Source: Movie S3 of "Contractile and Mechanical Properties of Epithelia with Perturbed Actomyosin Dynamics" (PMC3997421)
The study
The authors film dorsal closure in living Drosophila embryos. They alter myosin or actin activity genetically in the amnioserosa, the extra-embryonic epithelium bridging the dorsal gap in the epidermis, and use laser cuts to probe the mechanics of its cells and tissue.

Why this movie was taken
It is the example laser ablation for one genotype, ASGal4/UASctMLCK, in which a constitutively active Myosin Light Chain Kinase is expressed in the amnioserosa to raise myosin phosphorylation. Companion movies show wild type and two other perturbations. ubi-ECadherin-GFP (white) marks cell boundaries. Single panel. Cuts in the study were about 20 µm long, across the apical cortex of 3-4 cells, mostly parallel to the anterior-posterior axis; the cut's position and the embryo's orientation are not marked in the frames shown. Frames are 0.3 s apart; the printed clock runs from -2.4 s to 102.3 s, with 0 s presumably the cut. Scale bar 10 µm.

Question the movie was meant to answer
How do the cells next to the cut, and those further away, respond over time after ablation in this genotype?

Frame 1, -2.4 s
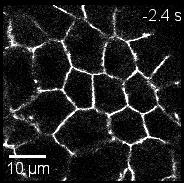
The amnioserosa is a single sheet of large, flat cells bridging the dorsal gap in the epidermis. Each cell carries an actomyosin network across its apical cortex, coupled through E-cadherin junctions to its neighbours, so the pull of one cell is balanced by the rest. In wild type, these cells pulse apically and shrink over time, helping draw the epidermal flanks together. Here, constitutively active MLCK should raise myosin phosphorylation and hence contractility. The cut will sever the apical cortex of a few cells: how fast and how far the tissue springs back reports the tension it carried relative to its viscous drag, and how far the movement spreads shows how well cells are mechanically coupled.

Before the cut, the sheet is intact and near force balance. ECadherin-GFP outlines closed polygons with mostly straight edges meeting at three-way vertices, as expected for junctions under tension; in wild type, slack, wavy junctions are common in earlier closure. Apical areas vary, from compact central cells about 8–10 µm across to neighbours nearer 14 µm, probably reflecting uneven contraction. Some peripheral junctions are faint or broken, more likely because they lie out of the focal plane than because adhesion is lost. A single frame cannot show pulsing, and straight edges alone do not measure tension.

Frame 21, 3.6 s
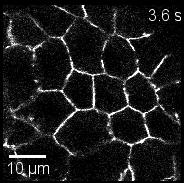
The laser has severed apical cortex, and the neighbouring tissue is pulling away from the weakened line: stored tension is being released against viscous drag. The line runs across the large upper-central cell and the oval cell beside it and reaches the cells flanking them, because from 0.3 s ECadherin-GFP is missing or thinned at matching levels of three junctions: the central cell's left junction, and both side junctions of the oval cell. These three breaks span about 18 µm, close to the cut length used in the study. Bleaching could add to them, so they don't prove that adhesion itself was cut.

Vertices on the two sides of the line separate, by about 1.3 µm along the central cell's left junction and 0.7 µm along the oval cell's sides by 3.6 s. More than half of this comes within the first 1.5–2 s, then slows, consistent with damped recoil. The oval cell gains about 10% in apical area as it lengthens across the line and its sides bow outward, and the cell on the central cell's left gains about 7%, probably because their apical cortex no longer draws their edges in. The central cell's area rises only 2–3%.

The compact cells below keep their shape and area; junctions further below hardly move, so visible strain is concentrated near the cut. Without wild type alongside, this cannot show how MLCK changes tension.

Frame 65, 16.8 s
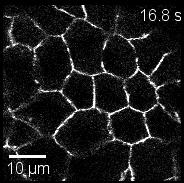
Most of the fast recoil is over, and the tissue sits near a new force balance: over these 13 s most vertices beside the cut move by no more than about 0.5 µm. This plateau fits stored tension dissipated against viscous and elastic resistance. The slowest part of the recoil continues along the central cell's left junction, which stretches by another 0.5 µm or so as its upper end creeps away from the line.

The oval cell reaches its largest apical area by about 8 s, some 12% above its pre-cut size, and has started to shrink slightly by 16.8 s. Its lower edges, nearly straight at 3.6 s, now curve outward, so it looks rounder. Probably its damaged apical cortex can't pull those junctions inward. Its lower right vertex rises by about 0.3 µm, but junctions further right, away from the line, rise by 0.4–0.5 µm too, so this is more likely a shared movement of that side than closure.

ECadherin-GFP remains missing or weak in the junction gaps. The oval cell's left gap grows to about 3 µm as its ends draw apart, while the right gap, about 2.5 µm at its widest near 12 s, has only begun to narrow. Neither fluorescence nor adhesion has visibly been restored. The compact cells below stay polygonal and connected, so deformation remains local.

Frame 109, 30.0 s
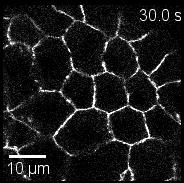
The tissue beside the cut is now creeping back, so the plateau has given way to slow recovery. The oval cell's upper vertices move toward the line by about 0.6–0.7 µm, and the large central cell's top edge descends by about 0.5 µm. The oval cell's lower right vertex rises by only about 0.2 µm, so its right side shortens by roughly 0.8 µm, mostly from above. This takes the whole 13 s, at about 0.06 µm/s, well below the initial recoil speed. By 30 s the oval cell has lost the area it gained and is back at its pre-cut size. Damaged cells are probably rebuilding contractile apical cortex, though neither actin nor myosin is imaged, and elastic return or normal pulsing could contribute.

The oval cell's right-hand gap narrows steadily from about 2 µm as its ends approach, and ECadherin-GFP spans it by about 28–30 s. The left gap stays close to 3 µm until about 26 s and regains only faint signal. The break in the central cell's left junction also persists. Junctional E-cadherin may be redistributing into the bleached or damaged stretches; sharper junctions at the oval cell's top could instead be returning to focus.

The compact cells below barely change, so recovery, like recoil, is strongest near the cut.

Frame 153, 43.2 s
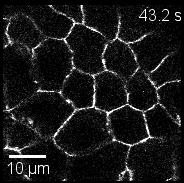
The cut cells keep drawing closed, and recovery now clearly includes the large upper-central cell as well as the oval one: each loses about 11% of its pre-cut apical area in this interval, which takes both below the size they had before the cut. The central cell's lower edge rises toward the line by about 0.2–0.3 µm and its upper vertices descend by 0.5–0.6 µm, so its height falls by roughly 0.7–0.9 µm. The oval cell's left side shortens by about 1 µm, and its bowed right side straightens after about 39 s. Shrinking past the starting size is more than elastic return alone should give, so renewed apical contraction is likely, although pulsing remains possible.

ECadherin-GFP now spans the oval cell's left gap, filling in mainly after about 38 s, later than the right gap. Shortening may concentrate remaining E-cadherin while more moves in; return to focus could contribute. The break in the central cell's left junction is still faint.

That left junction bends inward near the break, while the left compact cell bulges at its upper outer edge, which lengthens by about 0.6 µm, probably yielding to its contracting neighbour. More distant junctions move little, so recovery remains mostly local.

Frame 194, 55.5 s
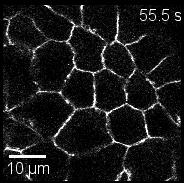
The cut cells are now actively constricting and drawing neighbours inward. The large upper-central cell loses about 1.2 µm in height as its top descends and its base rises, and its kinked left junction shortens by about 0.6 µm. It drops from 89% to 73% of its pre-cut area, and the oval cell from 89% to 76%. Both are now well below the size they had before the cut, so rebuilt actomyosin contraction explains this better than passive elastic return. A normal pulse could contribute.

The oval cell's lower edge, bowed outward at 43 s, is nearly straight by about 51 s, and its right vertex moves inward by about 0.7 µm, suggesting that apical tension is returning.

Pull now reaches the compact cells below: their shared junction lengthens by about 0.6 µm as its upper end rises while its lower end stays put. Junctions on the right also move inward a little, but most cells further below hardly deform.

ECadherin-GFP now continues across the last break, in the central cell's left junction. It also becomes thick and irregular along that cell's top junction, possibly from membrane folding or tilting. That junction doesn't clearly shorten.

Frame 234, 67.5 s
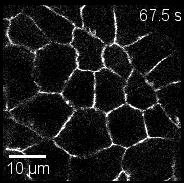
The cut cells are still constricting, but the pull now acts sideways as well as across the line. The large upper-central cell loses about 0.7–1 µm of width as its bent left junction moves steadily inward while its right junction stays almost fixed. Its height falls by another 0.8 µm. The oval cell also narrows by about 0.8 µm, mainly because its right side moves in. Both cells are down to 60–65% of their pre-cut area. This is better explained by an apical network contracting in several directions than by passive closure of a slit. Actomyosin has probably reassembled, though the same shrinkage could belong to a normal pulse.

The central cell's left junction becomes slightly wavy while it shortens by about another 0.5 µm, so tension probably pulls unevenly on it, or a little membrane is in excess.

The compact cells below yield again: their shared junction lengthens by another 0.4 µm or so, and the left cell's upper edge shortens. Further down, the cell below the right compact cell keeps expanding, and its lower vertices shift away by about 0.7–0.8 µm, weakening the picture of a static surround; independent area fluctuation could do this. ECadherin-GFP remains continuous across the former gaps.

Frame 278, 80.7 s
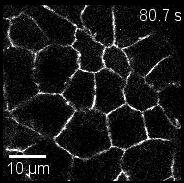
The cut cells are still constricting, but more slowly. The right part of the large upper-central cell's top junction sinks inward by up to about 1 µm and its left side advances by roughly 0.5 µm, while its right side hardly moves. The cell now has about 56% of its pre-cut area. The oval cell narrows by another 0.5 µm or so and is similarly reduced. Continued shrinkage well past reversal of the recoil supports rebuilt apical contractility, though it still can't be separated from a normal pulse. The central cell's left junction stays slightly wavy, although its length has fallen nearly in step with its span, so most of its membrane has probably been removed or folded out of the plane.

The central cell's base no longer rises; it slips back by about 0.2–0.3 µm, and the compact cells' shared junction bends at its lower end. The compact cells' neighbour on the right widens slightly, by 0.3–0.4 µm, and several lower vertices move away by about 0.5 µm. Surrounding cells are probably contracting and stretching independently as well as yielding to the cut cells. A shared drift may add to this, but the motion isn't uniform.

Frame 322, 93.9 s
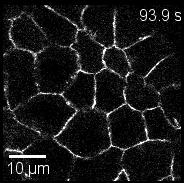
Constriction of the large upper-central cell has stalled, suggesting that rebuilt apical tension is now roughly balanced by the surrounding tissue. Its area reaches a minimum of about 55% of the pre-cut value near 86 s. Its top and base then shift the same way by about 0.2–0.4 µm, so its height scarcely changes. The oval cell no longer narrows but still shortens by about 0.5 µm along its long axis, ending near half its original area. A stall would fit completed recovery or the end of a contractile pulse; only a longer record could tell these apart.

The stretch of the compact cells below is relaxing: their shared junction loses about 0.4–0.5 µm, mainly because its upper end slips back, and it straightens. The left compact cell loses about 8% of its area while the right one holds, so contraction of that cell may help to draw the central cell's base back.

Well away from the cut, the upper-left cell's lower edge shortens by nearly 1 µm as its outer corner moves inward, without a matching loss of apical area, so the junction rather than the whole cell seems to shorten. ECadherin-GFP stays continuous across the former gaps, and the central cell's top junction remains frayed, so folded or tilted membrane probably persists there.

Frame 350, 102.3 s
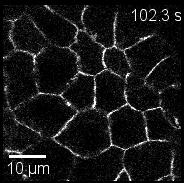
The stall now gives way to slight relaxation of the large upper-central cell: its base slips back toward the compact cells by about 0.3–0.5 µm while its top barely moves, and its area rises from about 56% to 59% of the pre-cut value. The compact cells' shared junction shortens by another 0.4 µm or so, so it is back near its pre-cut length. The left compact cell keeps shrinking a little, so its own contraction could be drawing the base away. Partial reversal also fits a contractile pulse ending on top of recovered apical cortex, and weakens a reading of steady wound closure. The central cell's left junction stays slightly wavy and dims toward its lower end. The oval cell hardly changes; its lower right corner is dim, possibly from loss of focus. Junctions on its right hold their positions.

Overall, cells by the cut recoil within seconds, pause, then constrict over about a minute to little more than half their original area; distant cells mostly respond weakly or move independently. No lasting gap or separation of cells is visible. Judging MLCK's effect requires the wild-type comparison.

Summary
The amnioserosa is a continuous sheet in which each cell's apical actomyosin pulls on its neighbours through E-cadherin junctions. Before the cut the sheet is near force balance. Severing the cortex along about 18 µm, through three aligned junctions, releases stored tension: vertices beside the cut separate by 0.7–1.3 µm by 3.6 s, mostly in the first 2 s, then nearly halt by 16.8 s. The oval cell gains about 12% in area at most, by about 8 s, and the large central cell only 2–3%. From about 17–30 s the damaged cells creep back, and from 30 to 81 s both constrict clearly, to about 56% of their pre-cut areas. Rebuilt contractile cortex is the likely motor, though neither actin nor myosin is imaged. ECadherin-GFP returns across the oval cell's right gap by about 28–30 s, its left gap after about 38 s, and the central cell's left junction by about 55 s. The central cell stalls near 86 s and relaxes slightly by 102.3 s. The sheet stays connected throughout.

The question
Largely answered for this embryo. Cells at the cut recoil within seconds (-2.4 to 3.6 s), plateau (16.8 s), reverse (30–43 s), constrict (55.5–80.7 s), then stall or slightly relax (93.9–102.3 s). Adjoining cells yield: the compact cells' shared junction lengthens from its shortest by about 1.2 µm, then shortens, and the cell on the central cell's left widens. Cells further away recoil little; later they change unevenly, two of them expanding by 17–25%, probably independently. Recoil is therefore local, while constriction spreads about one cell further. In the wild-type companion, vertices along a cut junction separate by about 2.6 µm by 3.6 s and 3.5 µm by about 15 s, and tissue over 20 µm from the line also moves. Smaller, more local recoil here fits reports that this genotype is stiffer and more solid-like (PMC4656187), but one embryo of each, possibly at different stages, cannot establish it.

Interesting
The constriction overshoots. By 102.3 s the oval cell's long axis is about 9.3 µm, against 12 µm before the cut, and it has about half its area. In an uncut embryo of the same genotype, the largest one-minute area loss per cell is typically about 15% and at most about 40% among 67 cells, whereas both cut cells lose 45–48% in a minute, together. A wound-triggered contraction is therefore more likely than coincident pulses. Calcium is a candidate: light-released calcium makes amnioserosa cells contract within a minute (PMC6893293). Overshoot: confident; cause: uncertain. Image myosin and calcium with ECadherin-GFP through the cut.

Junctions shorten nearly in step with the shrinking cells. The central cell's left junction falls from about 9.2 to 6.5 µm in length between 17 and 81 s and becomes only slightly wavy, while its top junction frays from about 48 s and shortens little. In normal closure, endocytosis keeps junction length matched to cell area (PMC6291457), but over minutes; folding out of the plane may contribute here. Moderately confident; z-stacks and endocytosis markers would test this.

The cell on the central cell's left gains about 9% in area during recoil and ends about 17% larger, while the two cut cells shrink. The gap in its shared junction shows that the cut reached its edge, so it may be weakened, or simply stretched by the contracting neighbour. Widening: confident; explanation: speculative. Mark the cut line, image cortical myosin and repeat with shorter cuts.

